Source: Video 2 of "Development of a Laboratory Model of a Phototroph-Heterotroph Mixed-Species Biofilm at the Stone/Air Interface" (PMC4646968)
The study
The authors grow a biofilm of two bacteria, the cyanobacterium Synechocystis PCC 6803 and Escherichia coli K12 MG1655 carrying GFP, on limestone coupons in a drip flow reactor, as a laboratory model of biofilms on outdoor stone monuments.

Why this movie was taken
It is part of the biocide test. A mature two-species biofilm on its stone coupon was exposed to undiluted D/2, a quaternary ammonium biocide used on monuments, and filmed by time-lapse confocal microscopy (10x dry objective). Green is GFP in E. coli; red is the autofluorescence of Synechocystis pigments. The signal in each channel is used as a readout of cell viability. The methods give one scan every 3 min over 45 min; the clock printed at lower right runs from 0 to about 38 min. Scale bar 100 µm. The small box at upper right appears to be an overview of the same field. An untreated control, not shown here, was used to check photobleaching.

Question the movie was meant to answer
Do the green and red signals change during exposure to the biocide, and if so where, when and how much in each species?

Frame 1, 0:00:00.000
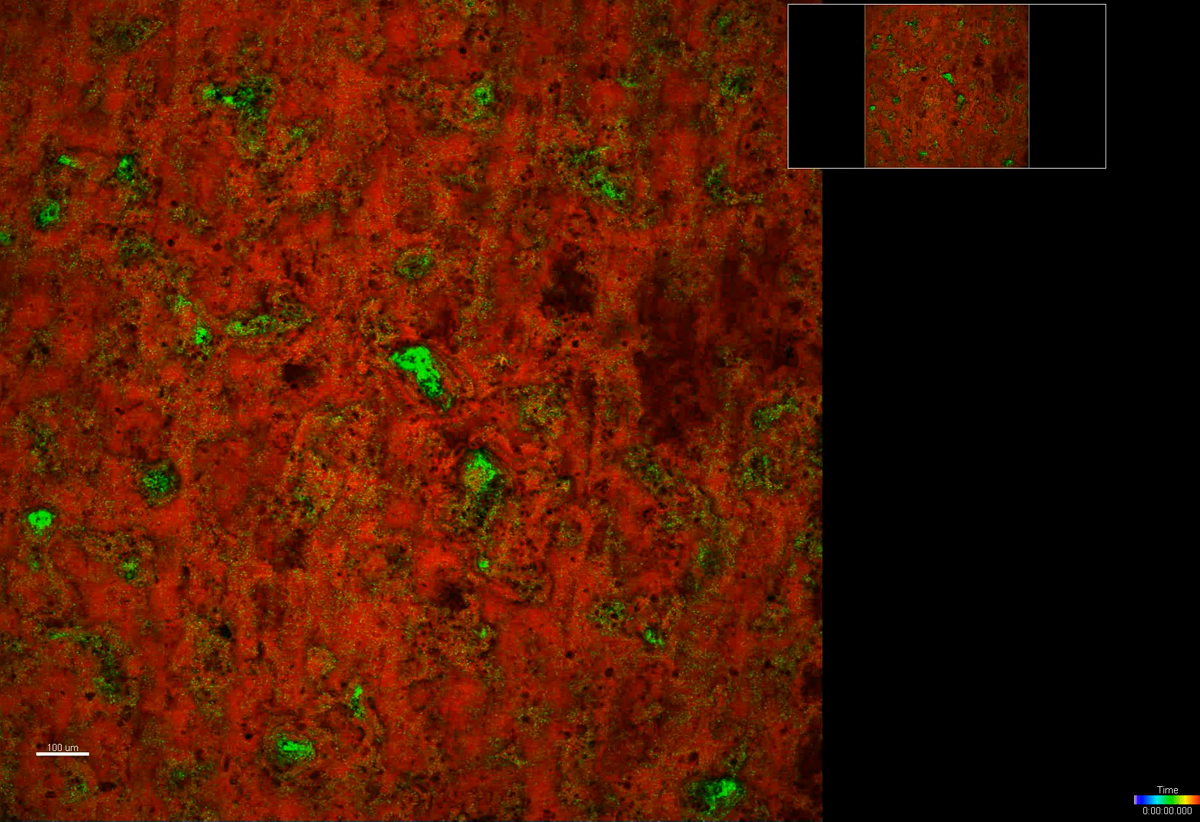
The biofilm is a two-species community on limestone, in which the cyanobacterium Synechocystis forms the bulk of the living layer and E. coli occupies pockets within it. Synechocystis harvests light with chlorophyll and phycobilisomes on its thylakoid membranes, whose autofluorescence reports pigment that is still intact. E. coli carries soluble GFP in its cytoplasm. As a heterotroph it probably lives on organic carbon released by its phototrophic neighbour, and matrix polymers probably hold both species to the stone.

The biocide now challenges this arrangement. Quaternary ammonium compounds are known to insert into and disrupt bacterial membranes, so E. coli could lose GFP by leakage or denaturation, while Synechocystis could lose signal as its pigment complexes come apart. Fluorescence is therefore an indirect measure of viability: a dead cell may keep glowing for a while.

At clock zero both species still give strong signal. Synechocystis pigment covers nearly the whole field, dimmer in a few patches where the layer is probably thinner or lies out of the focal plane. E. coli is concentrated in scattered clusters, from roughly 30 to just over 100 µm across, with fainter speckle between them, suggesting growth as local microcolonies. This single frame serves as the baseline and cannot yet show any biocide effect.

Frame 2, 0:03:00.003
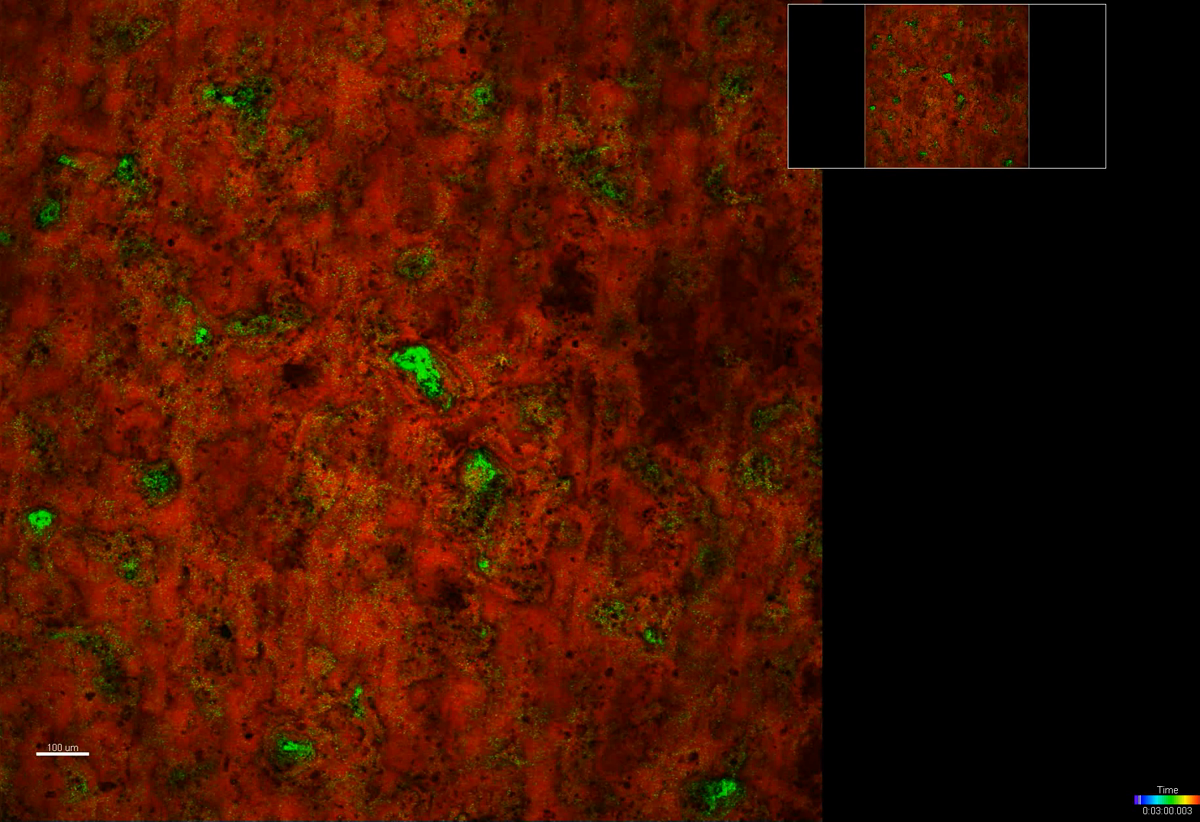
Within three minutes of the first scan, E. coli is already losing GFP signal, mainly where its cells are sparse. The fine speckle between clusters thins and the looser groups dim, most clearly around the weakly fluorescent patch of the layer, while the dense microcolonies near the field's centre stay bright. Scattered cells are probably more exposed, and membranes opened by the quaternary ammonium would let GFP leak out. Packed cells may be shielded by neighbours and matrix, though a dense cluster also has more GFP to lose before it looks dim.

Synechocystis pigment dims only modestly, chiefly in and around that same patch, and still covers most of the field. Its complexes sit in internal thylakoids, so they may outlast damage to the outer membranes. Because both signals fall together there, a small focus shift as the liquid wets or swells the biofilm could contribute, as could bleaching. The clusters hold their positions, so the biofilm is not visibly detaching.

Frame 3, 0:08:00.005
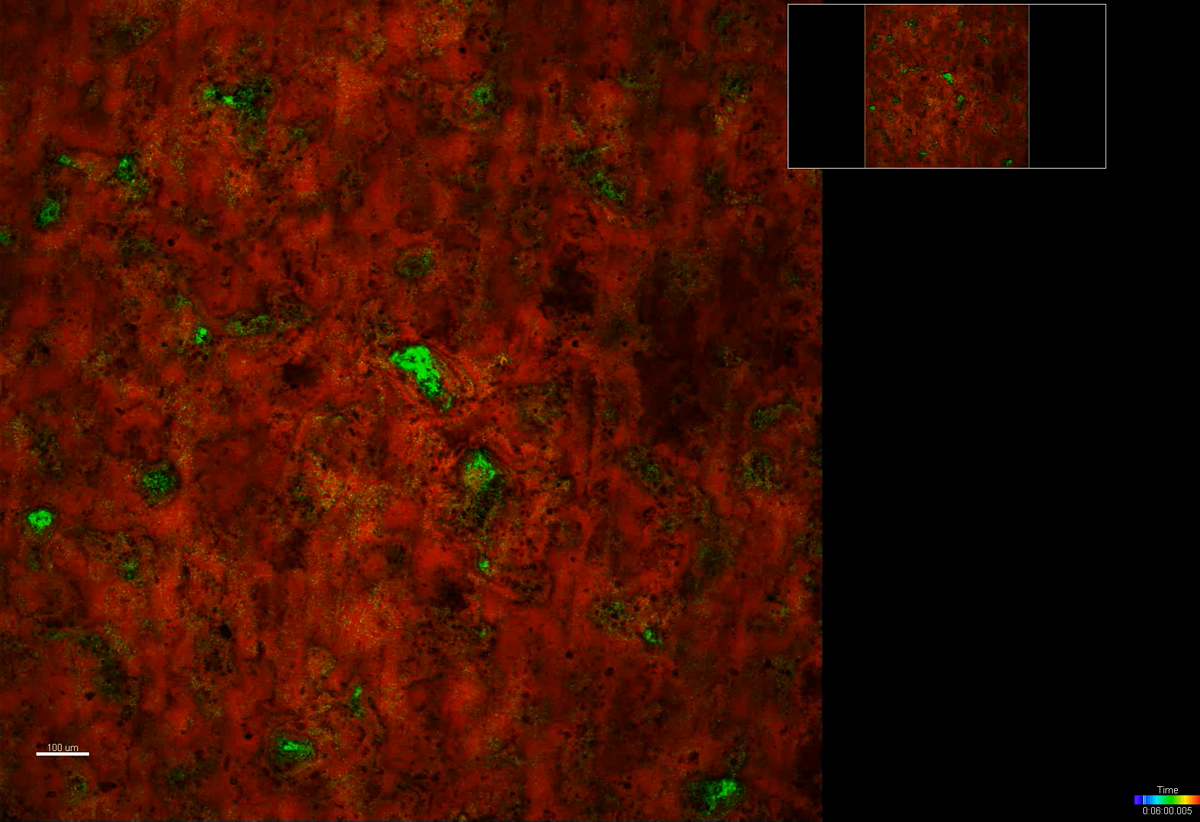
E. coli keeps losing GFP through the second three-minute step (the printed clock reads 6 min, matching the scan interval), and for the scattered cells the loss has not slowed: their diffuse signal drops by another quarter or so, as in the first step, and the area of bright speckle again roughly halves. Loose groups fade too. The largest central microcolony holds its signal, but other microcolonies are already dimmer, the one beside it by about a fifth since the first scan. This fits biocide reaching scattered cells first and opening their membranes, with protection varying from cluster to cluster. Only about a tenth of the central cluster is near the display ceiling, so saturation could hide some loss there, but not a large one.

Synechocystis dims at the same pace as before, by about an eighth, with its pigment pattern intact and its loss still deepest in the weakly fluorescent patch. Most of its pigment still fluoresces, which does not show the cells are alive.

Because the loss of speckle is now widespread and fine structure stays sharp, a local focus shift is a less likely explanation. Bleaching remains possible for part of the general dimming. Both species remain in place, with no visible detachment.

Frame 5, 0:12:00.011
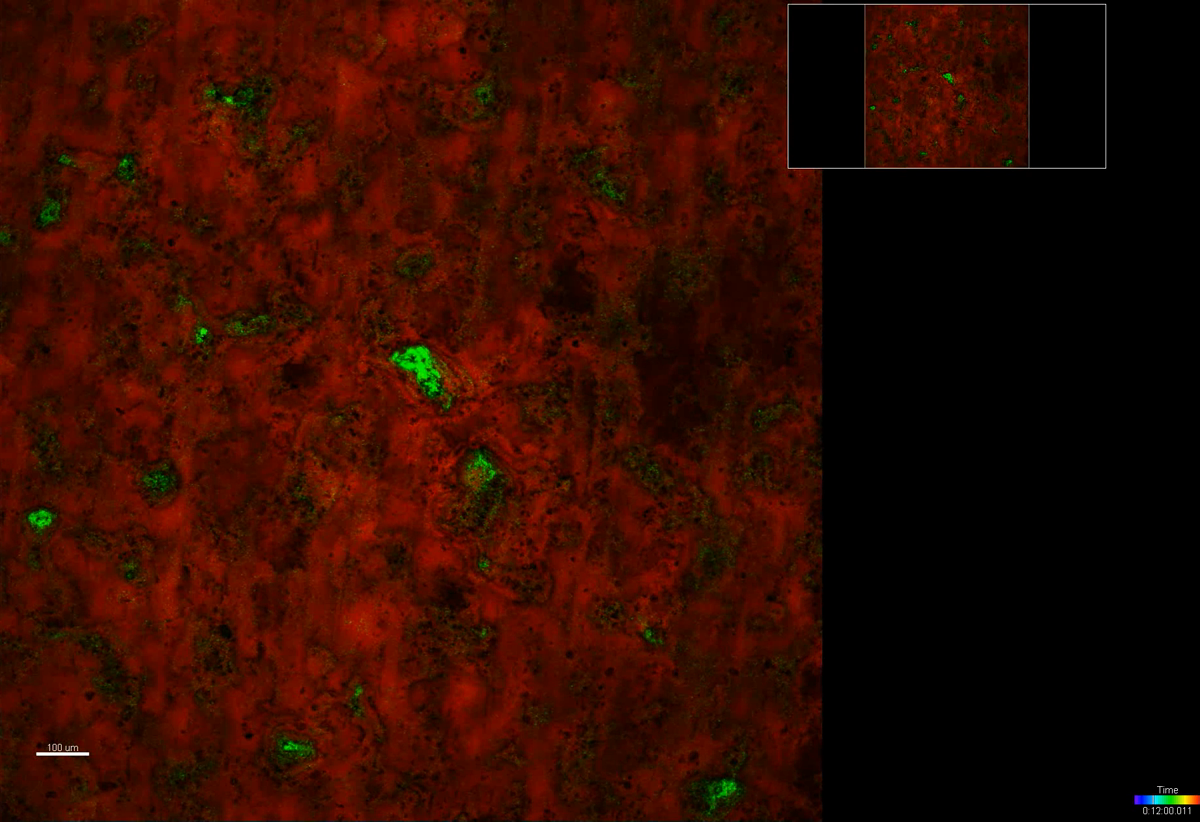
Scattered E. coli has now lost most of its GFP signal, while the largest microcolony still holds its own. Over these six minutes (the printed clock runs from 6 to 12 min), the fine speckle over the brighter Synechocystis areas thins by 9 min and has nearly gone by 12 min. The central microcolony barely changes, yet the one right beside it loses about a fifth of its remaining signal, and some small, compact clusters lose a third to nearly half. Compactness alone therefore does not protect cells; cluster size, or depth in the layer, may matter more. A few loose clusters that faded quickly at first now hold steady, so uniform bleaching fits poorly. In larger clusters, biocide entry or GFP escape is probably slower. Synechocystis fluorescence spilling into the GFP channel could add to the speckle, but that channel has fallen further than the pigment, so a fixed spillover cannot account for all of its loss.

Synechocystis keeps dimming across the field, by nearly a fifth over the six minutes, a little more slowly than before, with its broad pattern intact. Biocide reaching the thylakoids could be dismantling or quenching the pigment complexes, but bleaching could also contribute. Neither species visibly detaches, so the signal falls in place, and the remaining fluorescence does not establish survival.

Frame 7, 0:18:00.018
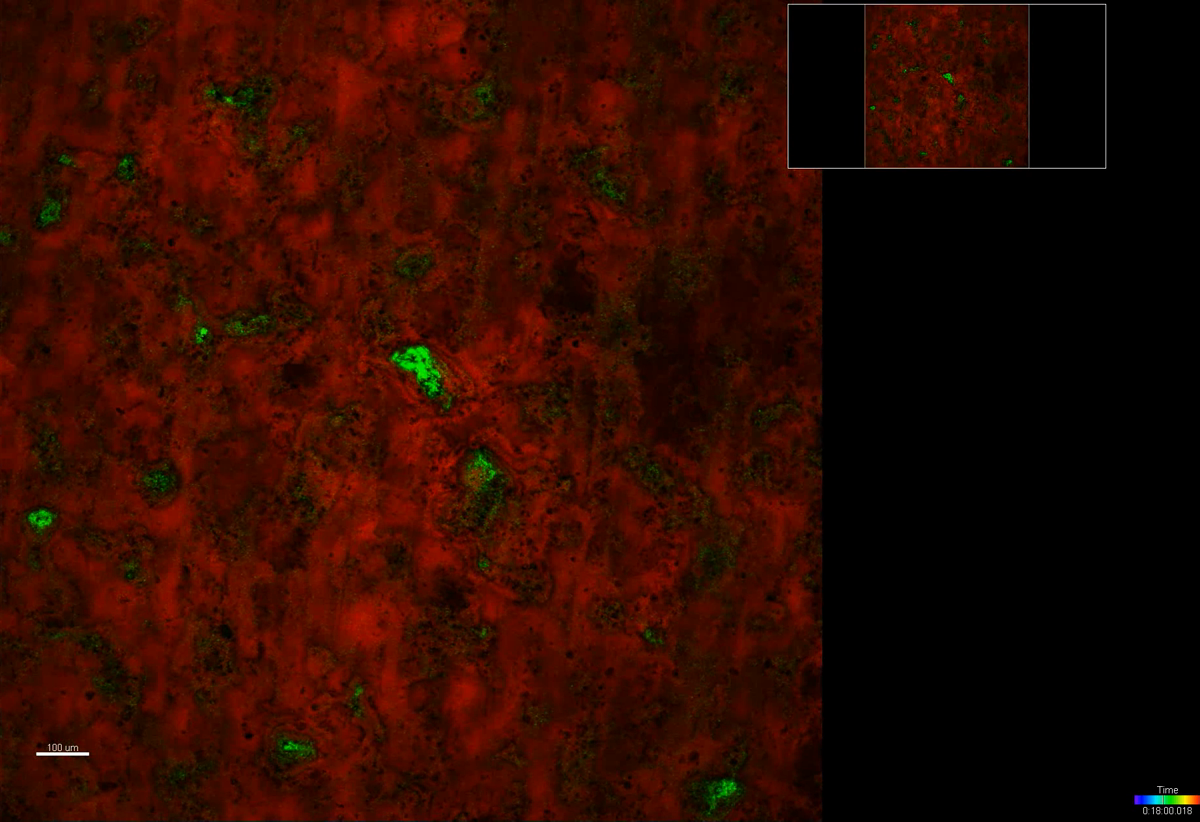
Signal loss has slowed in the scattered E. coli and in Synechocystis, but clustered E. coli is still fading. Over these six minutes, many small, compact microcolonies lose between a tenth and a quarter of their remaining GFP. The large central cluster keeps its outline and loses only about a twentieth, its first measurable decline, clearest in its thin margins. Some loose groups and the microcolony beside the central one change little. The last speckle over the brightest Synechocystis areas is mostly gone by 15 min, so the easily lost GFP signal is nearly exhausted.

A quick loss from exposed cells followed by a later one from clusters suggests that biocide reaches packed cells slowly or GFP leaves them slowly. Quaternary ammonium is cationic and could be held up by binding to anionic cell surfaces and matrix at the cluster edge, which would fit the early fading of the central cluster's margins. Alternatively, packed cells may already be dead but still hold folded GFP, which these frames cannot exclude.

Synechocystis dims only by about a twentieth, with its pattern preserved and hardly any change from 12 to 15 min, which fits slow pigment damage or a little bleaching. Both species stay in place, so the biocide is not visibly stripping the biofilm from the stone.

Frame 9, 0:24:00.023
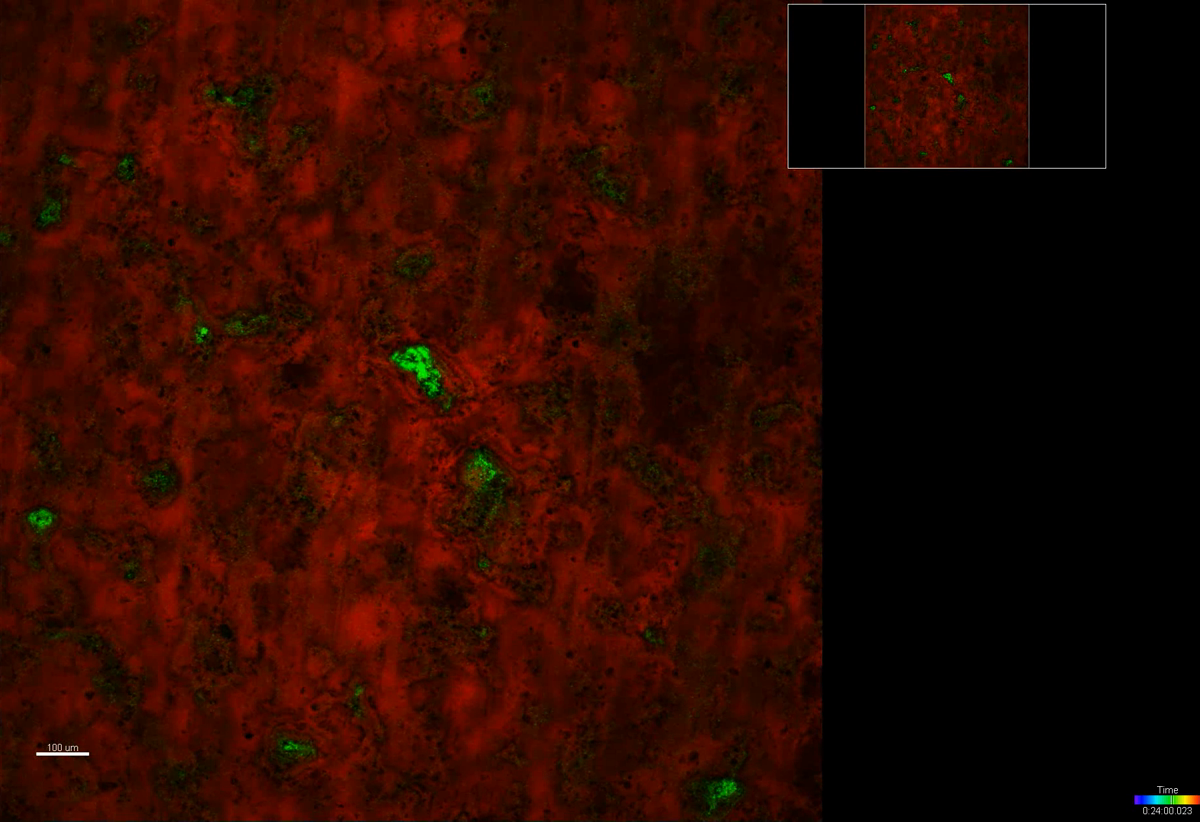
Clustered E. coli now fades faster, and the large central cluster clearly joins in. It loses about an eighth of its GFP over these six minutes, most of it between 21 and 24 min, and its brightest area shrinks while its outline stays put. Most small microcolonies lose a quarter or more of what remained, with much of that also falling in the last three minutes. The microcolony beside the central one is an exception and hardly changes, which argues against a focus or illumination change affecting the whole field.

This delayed decline suggests that packing postpones GFP loss rather than preventing it. Biocide may have built up inside the clusters until membranes gave way, or GFP may be escaping or denaturing in cells permeabilised earlier; the frames do not tell these apart. Fading graded by cluster size fits a continuum of exposure or GFP retention better than two sharp populations.

Synechocystis dims slightly and fairly evenly, by about 4%, with its bright and weak areas unchanged. I see no spreading front of pigment loss, so gradual pigment damage throughout the layer or bleaching both remain plausible. Both species stay in place, so the fading still reflects changes within the biofilm rather than detachment.

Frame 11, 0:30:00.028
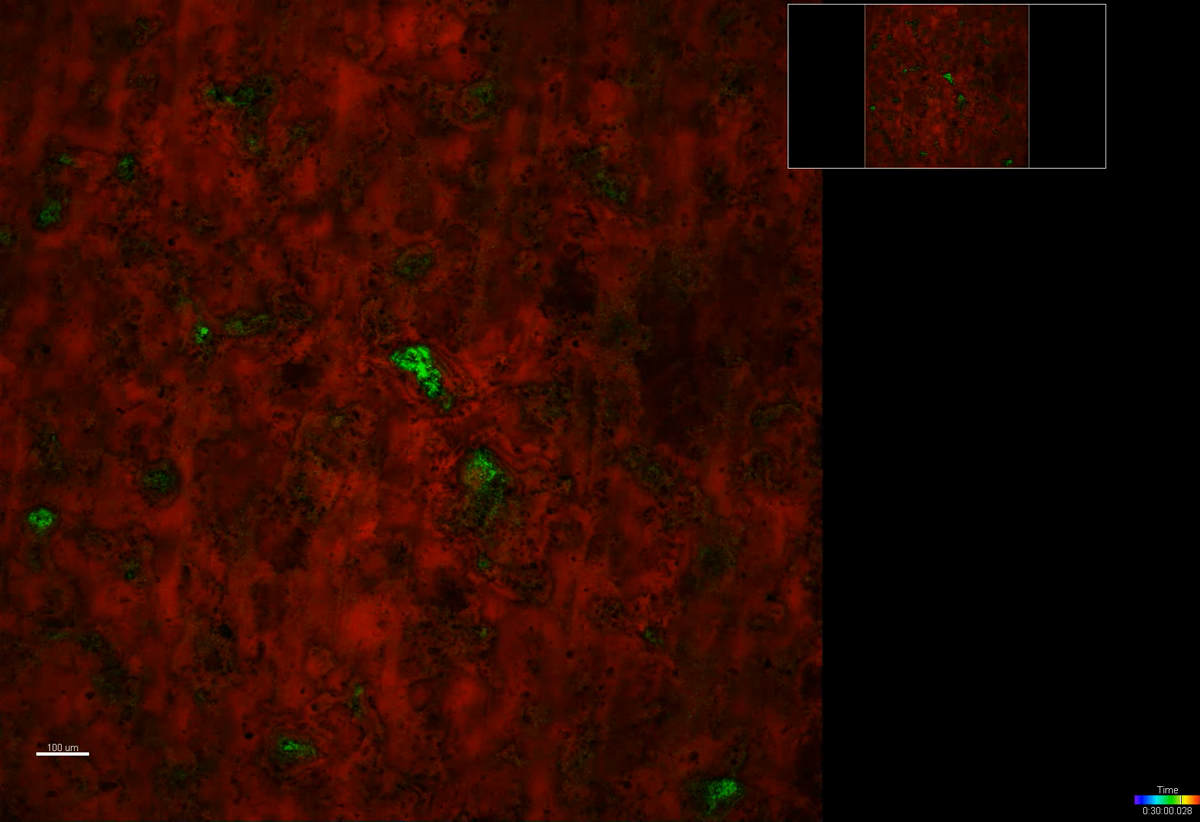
The accelerated GFP loss in clustered E. coli continues to 27 min and then nearly stops. The large central cluster loses about a seventh of its signal over these six minutes, most of it by 27 min. It turns visibly more granular as its weaker parts dim around a few bright foci, so even the best-protected microcolony is now giving up GFP. Most other microcolonies also drop to 27 min and then level off, while the one beside the central cluster again changes little.

The central cluster's margins have faded more than interior areas that started equally bright, which fits slower biocide entry or slower GFP escape from its core. No sharp front moves inward, however, and the neighbouring microcolony has faded evenly from edge to centre. Hindered penetration may therefore act in some clusters, while loss spread throughout the cluster fits others. Neither pattern requires the cells still shining to be alive.

Synechocystis pigment fades by about 4% to 27 min and then holds, with its pattern intact. Slow disruption of the pigment complexes could do this, but so could repeated scanning, so only the untreated control can separate them.

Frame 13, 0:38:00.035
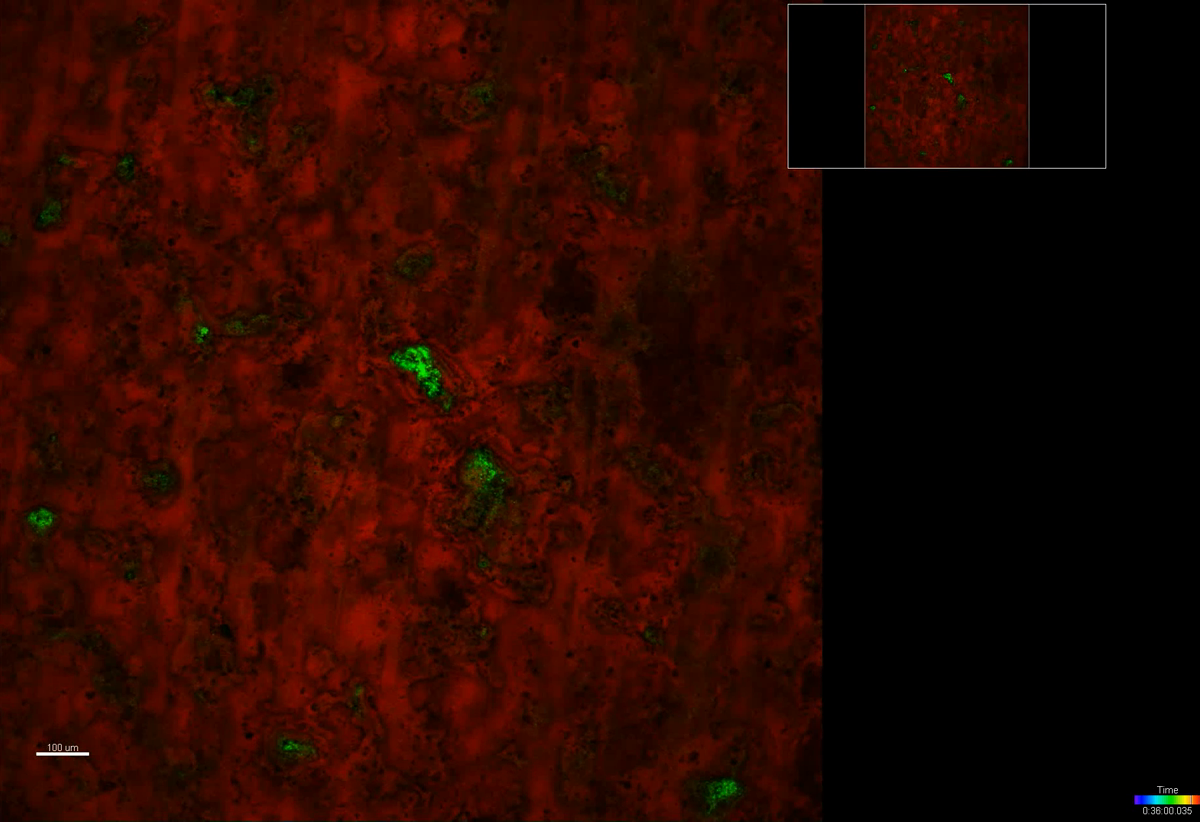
E. coli and Synechocystis are now close to a plateau, with only small further losses and both species in place. The printed clock reads 36 min, in line with the scan interval. Small, loose E. coli groups lose another tenth or so of their remaining GFP. The large central microcolony loses only a few per cent and keeps the granular look it had at 30 min, so its earlier decline has neither recovered nor continued at the same pace.

Synechocystis pigment fades by about 2%, without a front. Such small losses per scan, after more than a tenth in each of the first two, mean that bleaching at one constant rate cannot explain the whole course, unless a steady background makes up much of what remains.

Overall, sparse E. coli lost most of its GFP within about 12 min. Small microcolonies faded to roughly a quarter of their starting signal, the large central one kept about 70% after a late drop, and Synechocystis pigment fell by nearly half. Larger clusters probably slow biocide entry or GFP escape. The persistent GFP could mark surviving cells or dead cells retaining folded protein; only regrowth or an independent viability test would tell.

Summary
Synechocystis forms the bulk of this stone biofilm, and E. coli lives scattered through it and in pockets, probably on carbon its neighbour releases. Quaternary ammonium biocides are known to disrupt bacterial membranes and let cell contents leak out (PMC8894764), which could release GFP and, perhaps, disturb thylakoid pigments. By the printed clock, sparse E. coli loses signal first: the area of bright speckle roughly halves at each of the first two scans and has nearly gone by 12 min. Small microcolonies halve by about 12 min. The large central one holds until about 15 min, then fades, mostly between 21 and 27 min, when most other clusters also drop faster. It turns more granular and ends near 70% of its starting signal; small ones end near a quarter. Synechocystis pigment falls by 38% in the first 12 min and 47% by 36 min, with its broad pattern preserved. Little changes from 36 min to the last scan at 39 min. Neither species visibly detaches. Larger clusters probably slow biocide entry or GFP escape.

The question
The movie answers this largely for signal, but not for viability. Both signals fall. Diffuse GFP is down 56% at 12 min and 69% at 36 min. Clusters lose less the larger they are, and in two stages: an early decline and a second one at 21–27 min. Pigment loss is fastest in the first two scans and deepest in the patch that was already weak, which loses more than half, nearly all by 12 min; later dimming is even. These are displayed brightnesses, so the percentages are approximate, and saturation may hide a little loss in the brightest cluster. The slowing, and then the speeding up, in clusters fit steady bleaching poorly, but how much the biocide caused, especially in pigment, needs the untreated control. Nor does lost fluorescence prove death: in the companion movie of this type of biofilm being dried and rewetted, both signals fall by over 90% and then return.

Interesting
1. Larger E. coli clusters keep more GFP (sure): retention follows cluster area closely and starting brightness hardly at all, so a brighter start is not the explanation, though cluster thickness is unknown. In thin E. coli biofilms, biocides including one containing a quaternary ammonium were also less effective where coverage was higher (PMC5727120). The central cluster's margins fade before its core, but its neighbour fades evenly. Unsaturated z-stacks with a membrane-integrity dye, then regrowth after neutralising the biocide, would separate slow entry from slow escape.

2. Most clusters fade faster at 21–27 min, after a slower spell, while the central cluster's neighbour does not (sure of the timing, unsure of the cause). Biocide may build up inside clusters until membranes fail; a small focus change over part of the field is the main alternative. Repeats with z-stacks would tell.

3. E. coli clusters sit in pigment-poor pockets, with about half the surrounding pigment signal (sure). E. coli may push its neighbour aside, fill voids, or sit on top; side views in the companion movie show some clusters rising above the pigment layer. Time-lapse of growth would tell.

4. The early-lost speckle overlaps the Synechocystis layer (sure) and falls further than the pigment does, so it is not a fixed spillover; it is probably dispersed E. coli. After 12 min the faint remainder falls almost in step with pigment and could be spillover. A Synechocystis-only biofilm imaged with the same settings would distinguish them.

